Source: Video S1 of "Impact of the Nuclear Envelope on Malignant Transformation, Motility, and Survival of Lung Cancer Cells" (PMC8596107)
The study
The authors compare nuclear pore complexes in non-cancer cells and in human non-small cell lung cancer lines of low and high metastatic potential, and test how compounds that act on the nuclear pore permeability barrier affect the cells.

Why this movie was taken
It is the compound-free condition of a 2D motility series; companion movies show the same cell line exposed to different compounds. The cells are A549_3R, a highly metastatic line selected from A549 by three rounds of passage through mice. They were seeded on a collagen-rich matrix also containing laminin and fibronectin, left to attach for at least 3 h, and kept in medium with epidermal growth factor for 10 min before recording. Controls received solvent (water) only. Single panel, greyscale transmitted light, no fluorescent marker. One frame per 10 min for 10 h at 37 °C (61 frames). No scale bar or clock is printed.

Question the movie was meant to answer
How do the shape and position of these cells behave over 10 h without any added compound?

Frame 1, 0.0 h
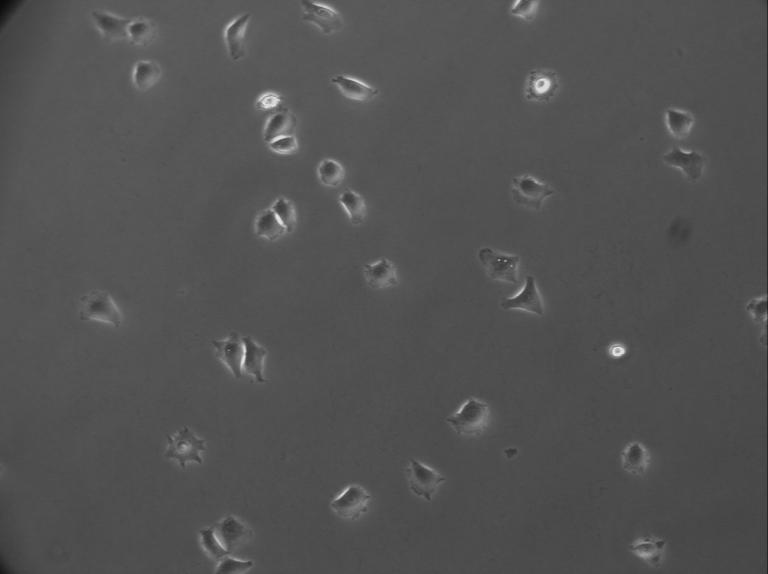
These are A549_3R lung adenocarcinoma cells, selected in mice for metastasis, crawling as individuals or small groups on collagen with laminin and fibronectin. In cells of this kind, integrins grip the matrix, Rac- and Arp2/3-driven actin polymerisation pushes a lamellipodium forward, and Rho-driven myosin contraction pulls in the rear; EGF, added shortly before recording, stimulates that protrusion through its receptor. With only solvent present, the next 10 h should show how far this machinery reshapes and moves the cells by itself, the baseline against which compounds acting on the nuclear pore barrier are judged.

After at least 3 h of attachment, most cells have adhered and flattened, but they have not settled on one shape. Some are still compact discs, some send out several short points, including a star-shaped cell probably anchored at many separate adhesions, and others are already wedge- or spindle-shaped, suggesting a front–rear axis. A few stay rounded and strongly refractile, so they are thick and little spread; they could be late attachers, cells entering mitosis or dying cells, and one frame cannot decide. Several cells sit in tight pairs, either recent sisters or neighbours in contact, while wide bare matrix leaves most free to migrate.

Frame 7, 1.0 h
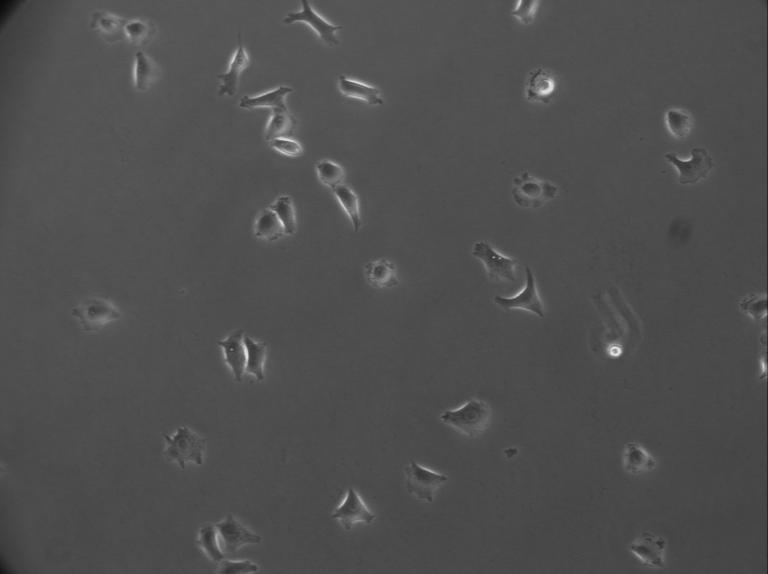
The cells are mostly remodelling their shape rather than travelling: protrusions form and edges pull in, while most cell bodies stay within about a cell length of where they began. The rounded cell at the top of the small chain flattened within about 10 min, then stretched into a spindle with broad ends. That rules out dying for this cell; it was probably a late attacher or had recently divided, though no division was seen.

One cell nearby has clearly polarised: it moved away from its starting point behind a broadening front, leaving a thin tail, as expected when the front advances before rear adhesions release. Others have elongated, or drawn a disc into a three-pointed shape with concave edges, probably actomyosin tension between separate adhesions. The star-shaped cell kept several points and stayed put, fitting competing protrusions that cancel out. Touching pairs mostly remain together, and the small refractile cell in open matrix has still not spread.

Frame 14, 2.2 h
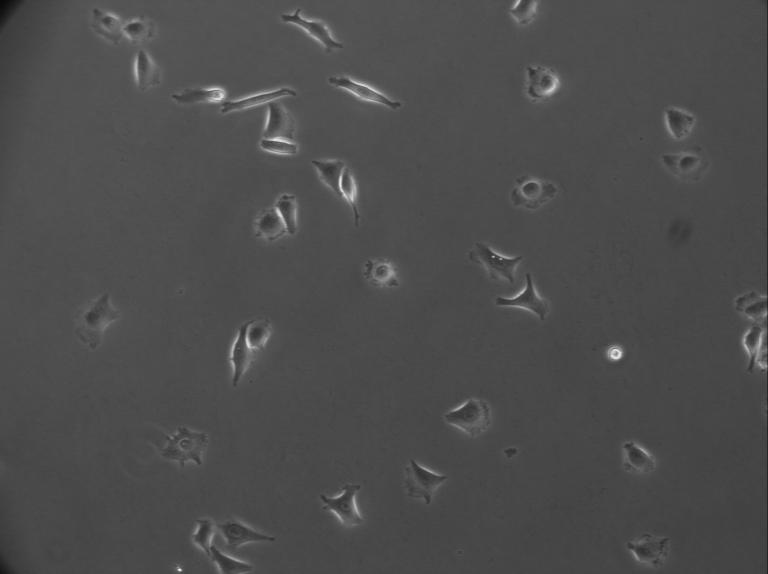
The cells are still mainly reshaping in place, but the polarised cell beside the chain shows one full step of migration. Its front reached the end of the chain's top spindle, then extended away over open matrix. The rear stayed attached at first, so the cell bent; it then drew into a bright, thick knob and swung into line behind the new front, presumably as adhesions released under myosin contraction. Turning away on meeting a neighbour would fit contact inhibition of locomotion, but one encounter cannot prove it.

The elongated cell right of the chain stretched at both ends with little displacement, as if two opposed protrusions were pulling against each other. In one touching pair a cell drew in its edges and thickened while its partner lengthened; no division followed. In another, the partners slid alongside each other, so contact does not lock cells in place. A crescent-shaped cell filled in its concave edge, while the star-shaped cell stayed put and the small refractile one remained unspread.

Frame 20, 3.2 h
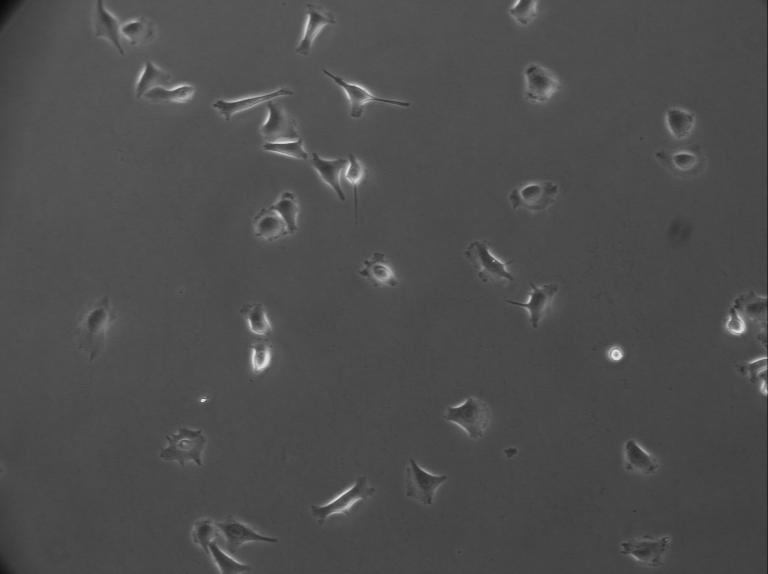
Several cells now break their old axis and build a new one, and one touching pair comes apart. The spindle near the top edge drew into a compact, thick body by 2.5 h, then re-extended along a different axis by about 3 h, so adhesion and polarity can be rebuilt within half an hour. The opposed spindle right of the chain pushed a third front from its flank while its two ends thinned into processes, probably because neither end could win.

In the separating pair, the cells slid past each other to lie end to end, kept a narrow link, then parted at about 3.2 h, both thickened. Traction in opposite directions on weak junctions would explain this; no rounding and cleavage preceded it.

The migrating cell beside the chain advanced until it met a wedge-shaped neighbour, without visible retraction so far. Below the chain, another cell pulled its body up, leaving a long thin tail, a rear still adhering. The star-shaped cell stayed put.

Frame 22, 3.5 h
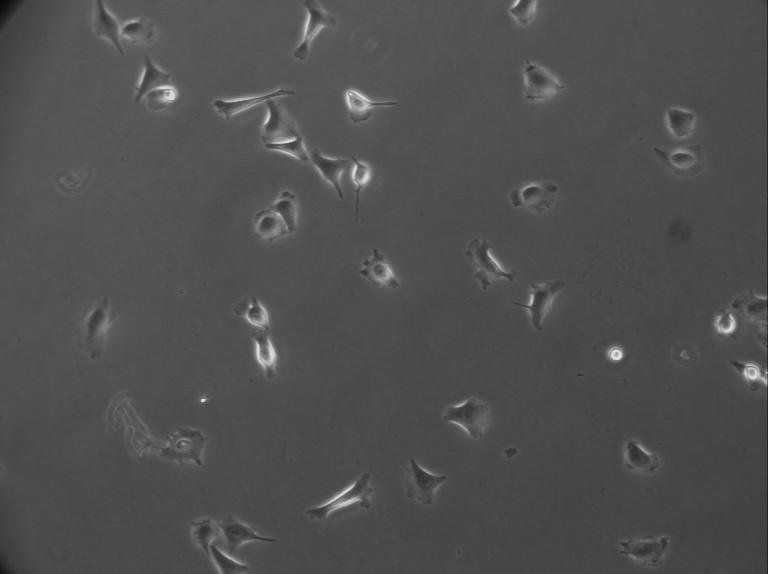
The three-way contest in the spindle right of the chain is resolving by loss of one arm. Its flank front first broadened into a lamella; within the next 10 min the process pointing toward the chain was gone and the body had thickened, leaving the lamella and one shorter process. Probably the adhesions at that tip gave way under myosin tension, and the released material drew into the body.

The parting reported at 3.2 h was not final: the lower cell extended toward its former partner and the two now touch or nearly touch again, so separation without added compound can be brief.

In the pair left of the chain, the elongated partner shortened into a thick knob with a flatter skirt. The tailed cell below the chain advanced little, its tail still anchored.

The faint wavy outline beside one spiky cell appeared with similar rings over bare matrix, so it is probably drifting material rather than protrusion; that cell's body stayed put.

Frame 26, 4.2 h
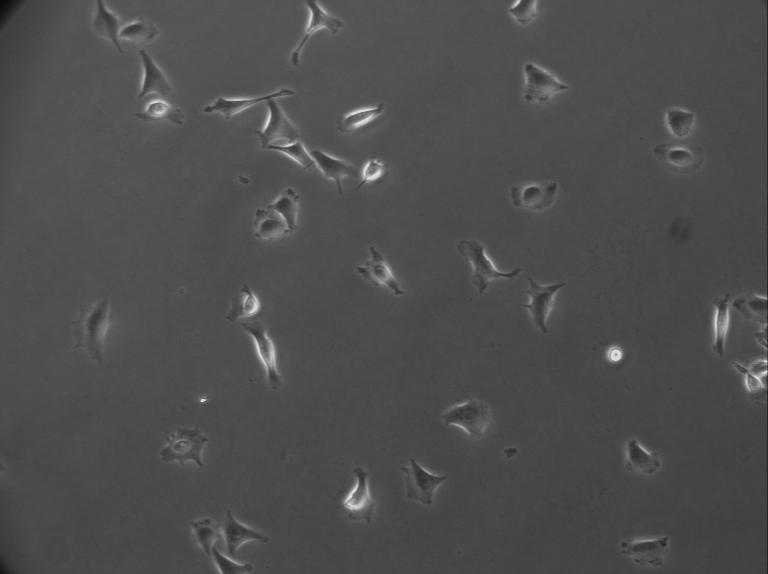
Rear release dominates this interval, at two speeds. The spindle right of the chain lost its remaining process within 10 min and drew into a thick, nearly round body with a thin skirt. It then re-extended along a new, oblique axis by 4.2 h without dividing, so this was probably contraction after its last long anchor failed, then renewed protrusion. A spindle near the bottom behaved similarly: its trailing end thinned to a thread by 4.0 h, then pulled in within 10 min, piling the body behind its lamella. By contrast, the tailed cell below the chain shortened its tail gradually while the body advanced away from it, suggesting adhesions let go piecemeal.

A rounded cell at the right edge stretched into a spindle, and the knobbed cell left of the chain spread a skirt again. The re-contacting pair parted again by 3.7 h; the lower cell has since lengthened and its end lies close to its partner. The many-pointed cell near the centre is elongating. The wavy outline vanished within 10 min, supporting drift.

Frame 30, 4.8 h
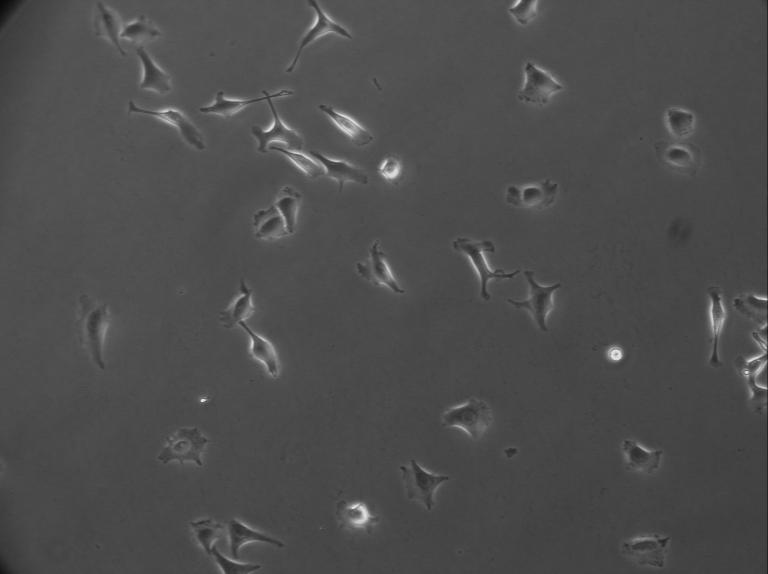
The cells again retract, round up and rebuild polarity, and the spindle right of the chain shows that this cycle repeats. It drew into a thick disc within 10 min, stayed compact at 4.5 h, then re-extended by 4.7 h roughly perpendicular to its former axis, still as one cell. Its direction is therefore not locked to the old axis; probably whichever new front Rac and actin establish first takes over once the old anchors go.

Two neighbours are in the rounded phase now. The cell at the chain's end lost its short tail by 4.5 h and has not re-spread; the one near the bottom drew its thinning upper process in during the last 10 min. Contraction seems likelier than mitosis, but neither has yet re-spread.

In the parting-and-touching pair, the lower cell's far end thinned, then released by 4.8 h, while a narrow process still reaches its partner, so this time that end held. The knobbed cell left of the chain became a long spindle and left its partner.

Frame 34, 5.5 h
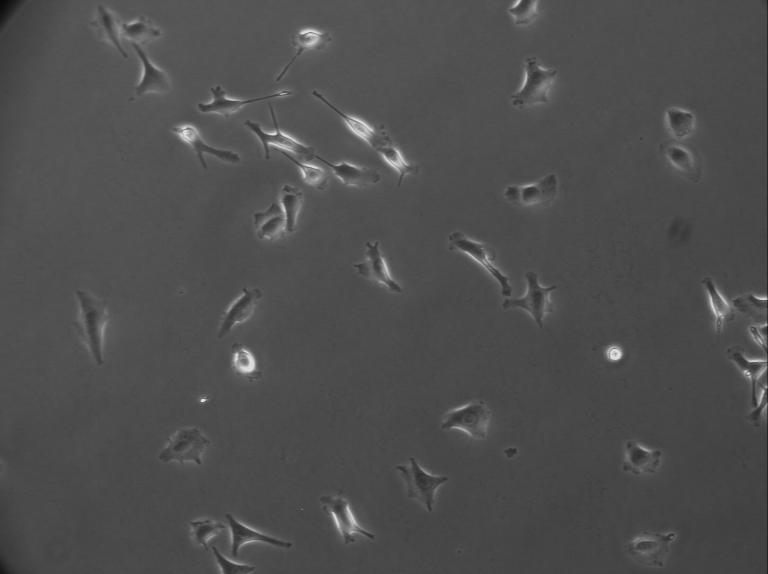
Both cells that were rounded at 4.8 h have re-spread without dividing, which supports transient contraction over mitosis. The bottom one began spreading by 5.0 h and is now a bar with drawn-out corners. The one at the chain's end stayed compact until about 5.2 h, then extended into a spindle that meets the advancing front of the spindle right of the chain. That spindle's opposite tip also keeps advancing over bare matrix on a lengthening process, so two protrusions are stretching it from both ends.

Other cells have entered the compact phase. In the parting pair, the lower cell's link to its partner gave way by 5.0 h; it rounded up, showed a thin process toward its partner, then lost it by 5.5 h. The cell that left its partner left of the chain forked at its front by 5.3 h, then pulled in its long rear process within 10 min, piling up a refractile body behind the fork. Myosin tension outlasting rear adhesions probably explains this snap. The three-armed cell at the top also contracted, but one straight tail still holds.

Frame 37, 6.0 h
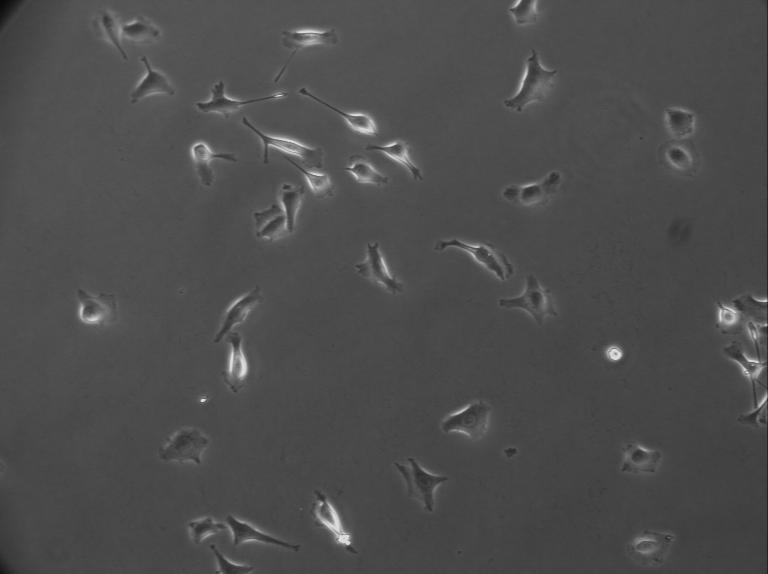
Contact and reversal dominate this interval. The spindle right of the chain met the chain-end cell, stayed in contact through 5.8 h, then lost its front and thickened as the two parted by 6.0 h, while its opposite tip kept creeping forward. The elongated cell touching a star-shaped neighbour right of centre likewise withdrew its contacting end and extended the opposite one. Both fit contact inhibition of locomotion. However, the rounded cell of the parting pair re-spread without dividing and extended back to its partner, so contact does not always repel.

The large spindle at the far left shows front before release: its flank spread a lamella by 5.7 h, its lower tail then retracted within 10 min, and the body thickened. Myosin probably pulled in the tail once its adhesions weakened. In the forked cell, one branch thins while the other broadens. The top cell has spread crosswise, its old tail still holding.

The bar-shaped cell near the bottom gains a passenger. A bright rounded body showed at the edge of the field below it at 5.7 h; ten minutes later that body was gone and a granular, refractile clump sat on the cell's previously clean tip. The cell probably caught floating debris or a dying cell.

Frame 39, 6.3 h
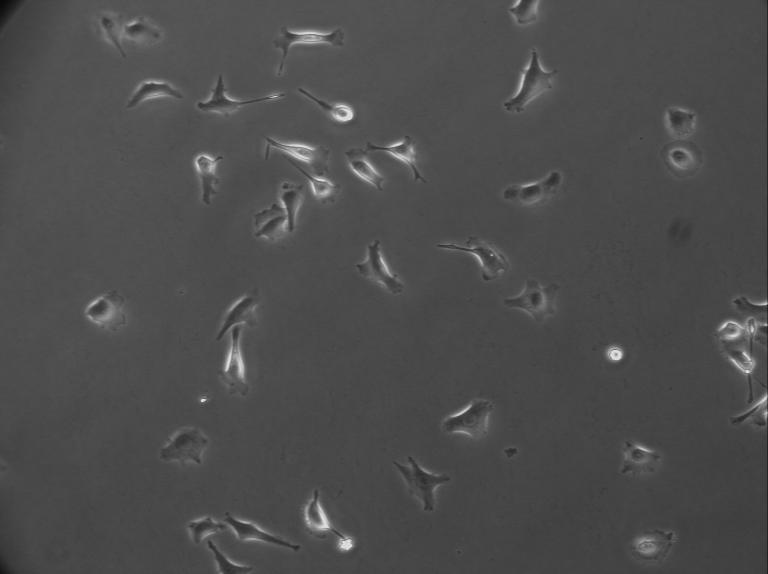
Several cells settle on one axis as a losing arm gives way. The forked cell left of the chain kept both branches at 6.2 h, then pulled its thin one to a stub within 10 min while the other lengthened. The Y-shaped chain cell lost its long upper arm equally fast, and the three-pointed cell above drew in its process by 6.2 h and became a crescent. Probably myosin tension broke the weakest adhesions first.

The cell that parted from the chain-end cell rounded further, and its body moved back toward a tip that stayed put. That tip is now acting as an anchor.

At the far left, the cell shifted toward its new lamella and flattened, completing the turn begun before its tail released. The cell that recoiled from the star-shaped one did not sustain its reversal: its opposite end thinned to a tail while the body fanned out near that neighbour. The recoil was therefore brief, weakening the case for lasting contact inhibition there.

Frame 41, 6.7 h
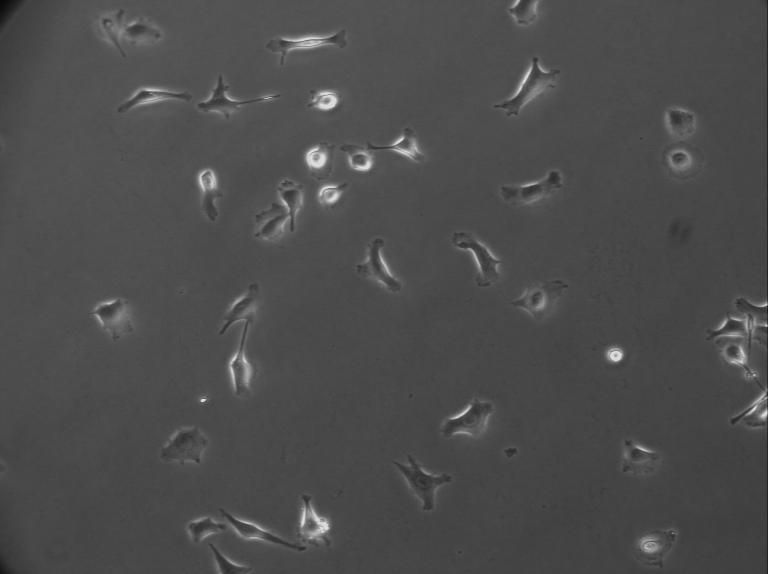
Rear release followed by rounding sweeps the chain. Its long-tailed spindles and the cell at its right end still had elongated shapes at 6.5 h; ten minutes later all three were compact and refractile, with small skirts left. The cell above them, which had been held by an anchoring tip, lost that hold first, by 6.5 h, and its body kept shifting toward the former tip. Tension outlasting the adhesions probably explains each collapse. The near-synchrony may be chance, or mechanical: two of these cells overlapped, so one release could have unloaded the other. No cell divided.

Rear loss need not end in rounding. The elongated cell that had recoiled from its star-shaped neighbour right of centre pulled its tail in within 10 min, then broadened on that same side into an arched bar. The crescent re-extended both ends.

Left of the chain, the body followed its lower front. Near the bottom, the cell carrying the granular clump shortened the process that held it and so drew the clump against its flank. Retraction thus moves attached cargo with it, as expected if the clump adheres to the cell surface.

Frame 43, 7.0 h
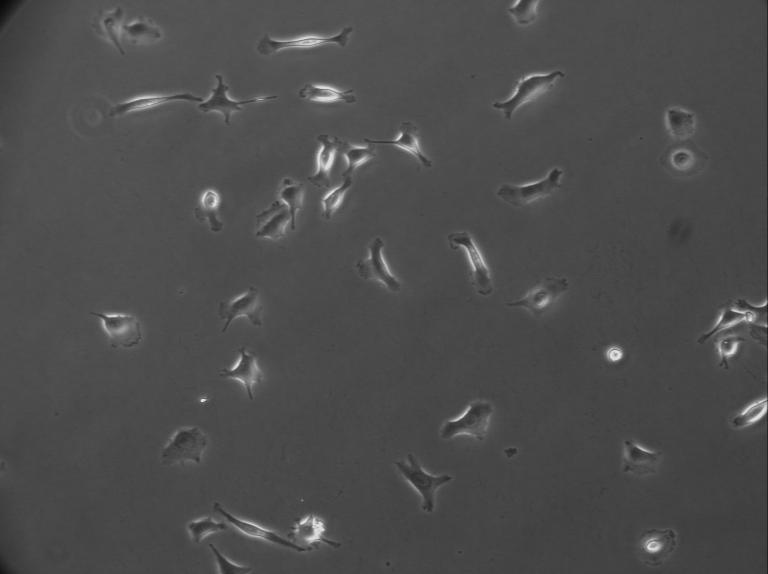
The collapse around the chain was transient: all four compact cells, the three in the chain and the one just above, began stretching by 6.8 h and are spindles or angular shapes by 7.0 h, none having divided. Their rounding was therefore contraction after rear release. Enough adhesion probably survived in the remaining skirts for actin to rebuild protrusions quickly.

The parting pair separated again: the lower cell's long process toward its partner was gone by 6.8 h, and that cell is now many-pointed, while its partner broadened below. Left of the chain, the body rounded further as it shifted toward its lower front, which still holds. The far-left cell polarised, its lamella advancing away from a corner drawn into a thin tail.

New contact forms at the upper left, where the former crescent extended until its tip met the pointed cell beside it. Right of centre, the cell that had recoiled is straightening back toward its neighbour, but bare matrix still separates them.

Near the bottom, the clump-bearing cell extended a new process before losing its upper one, so it still polarises with the clump on its flank.

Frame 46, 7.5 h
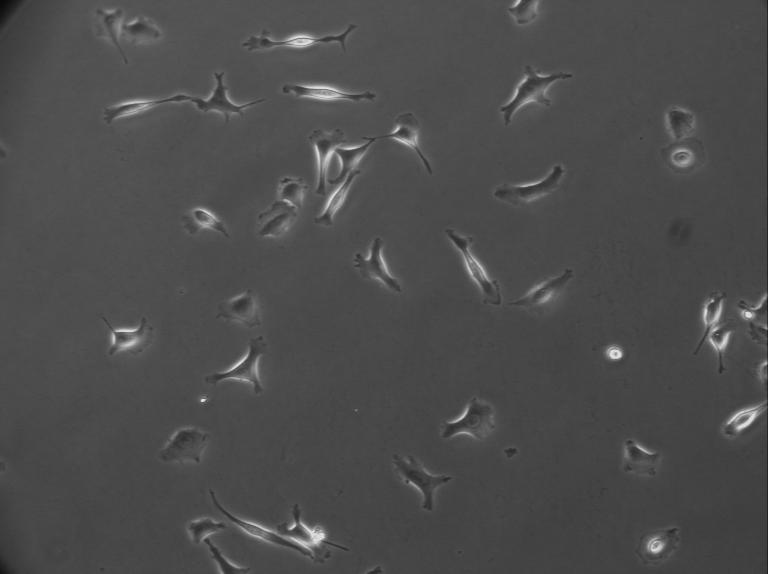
The cells around the chain are moving from contraction into elongation, which strengthens the reading that their collapse was transient. The chain's three cells lengthened steadily, and by 7.2 h one had met the thin process of the cell that once stood at the chain's end and now lies beyond its upper right. The cell left of the chain stayed round until its skirt spread by 7.3 h, then became an oblique spindle without dividing. The short spindle above the chain lengthened by about 60%, with both ends extending, probably opposed protrusions stretching a still-attached body.

At the right edge, a cell parted from its edge-side neighbours within 10 min; it and the cell below then drew out narrow processes while staying together. In the parting pair, the lower cell lost its lower spike, then pushed a broad end back toward its partner, which retracted its own process.

Near the bottom, the clump-bearing cell extended a new upward process with the clump still on its flank, so the cargo does not stop it protruding. That cell now also touches the spindle beside it.

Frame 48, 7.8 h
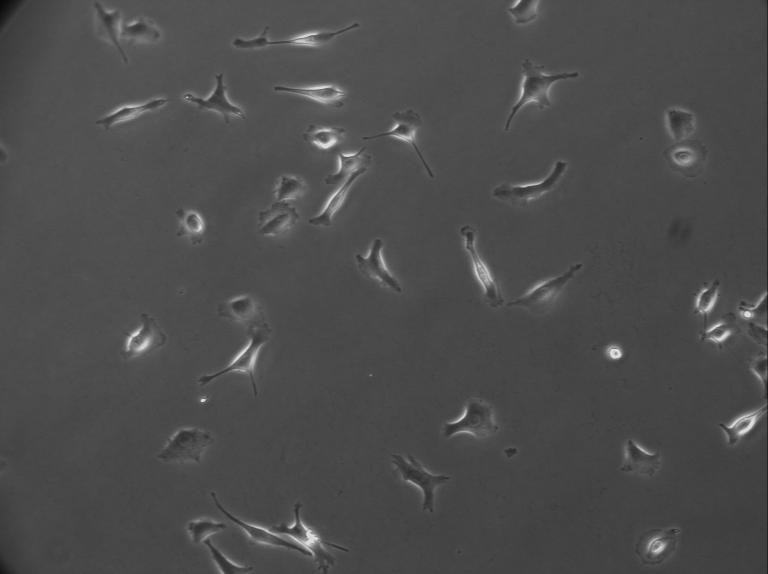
Rear release again drives the largest changes, and in each case the body moves toward whichever front still holds. The chain's left spindle thinned and shortened its lower tail by 7.7 h, then became a compact, refractile cell at its upper fan by 7.8 h. The cell left of the chain did the same in the opposite direction, losing its tail and rounding beside its left skirt, its second such collapse. The far-left cell's thin tail shortened, its body thickened, and it then spread on the lamella side. Myosin tension overcoming a weakening rear anchor probably explains all three; none divided.

The spindle above the chain stayed stretched until 7.7 h, then pulled in its right end within 10 min, so its apparent balance of opposed protrusions was unstable.

The former crescent at the upper left parted from its pointed neighbour by 7.7 h, the latter also losing its far process. By contrast, the two elongated cells right of centre closed to a near-touch, and the parting pair's lower cell extended back into apparent contact. Contact therefore still has no single outcome.

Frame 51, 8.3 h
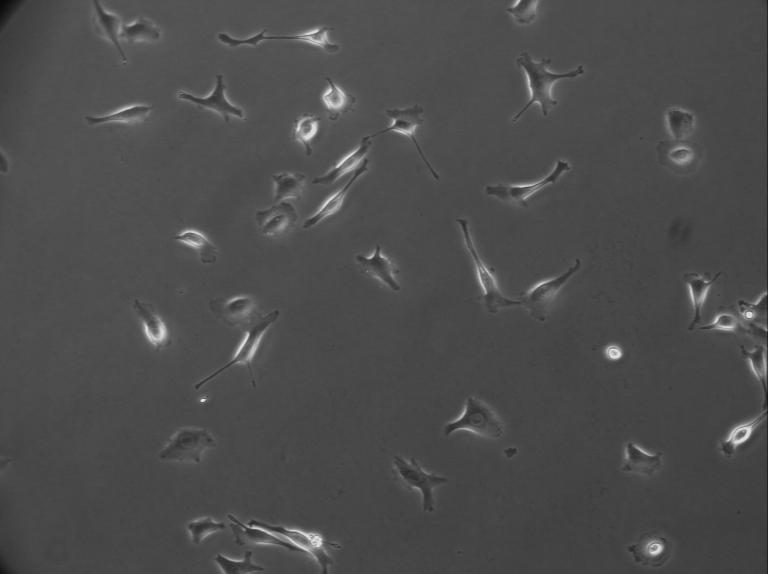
The same cycle of front spreading, rear release and rebuilding continues, and the spindle above the chain shows its order clearly. Its right end fanned into a lamella by 8.0 h while the left tail stayed anchored; the tail was pulled in only between 8.2 and 8.3 h, leaving a thick, rounded body at the fan. Probably myosin tension rose against a stronger front until the rear adhesions failed.

In the chain, the angular cell stretched into a spindle parallel to its neighbour, while the refractile one beside them stays compact. The cell left of the chain re-extended obliquely without dividing. The far-left cell lost its side lamella and lower tip and now lies along a new axis, so that lamella did not fix its direction.

The long cell near the top withdrew its outer process and re-spread there, but its rear does not follow: a thin strand runs from the body to a swelling that stays adherent. At the lower left, two touching cells parted. The clump-bearing cell lost its upper process and now lies alongside its spindle neighbour, the clump still attached.

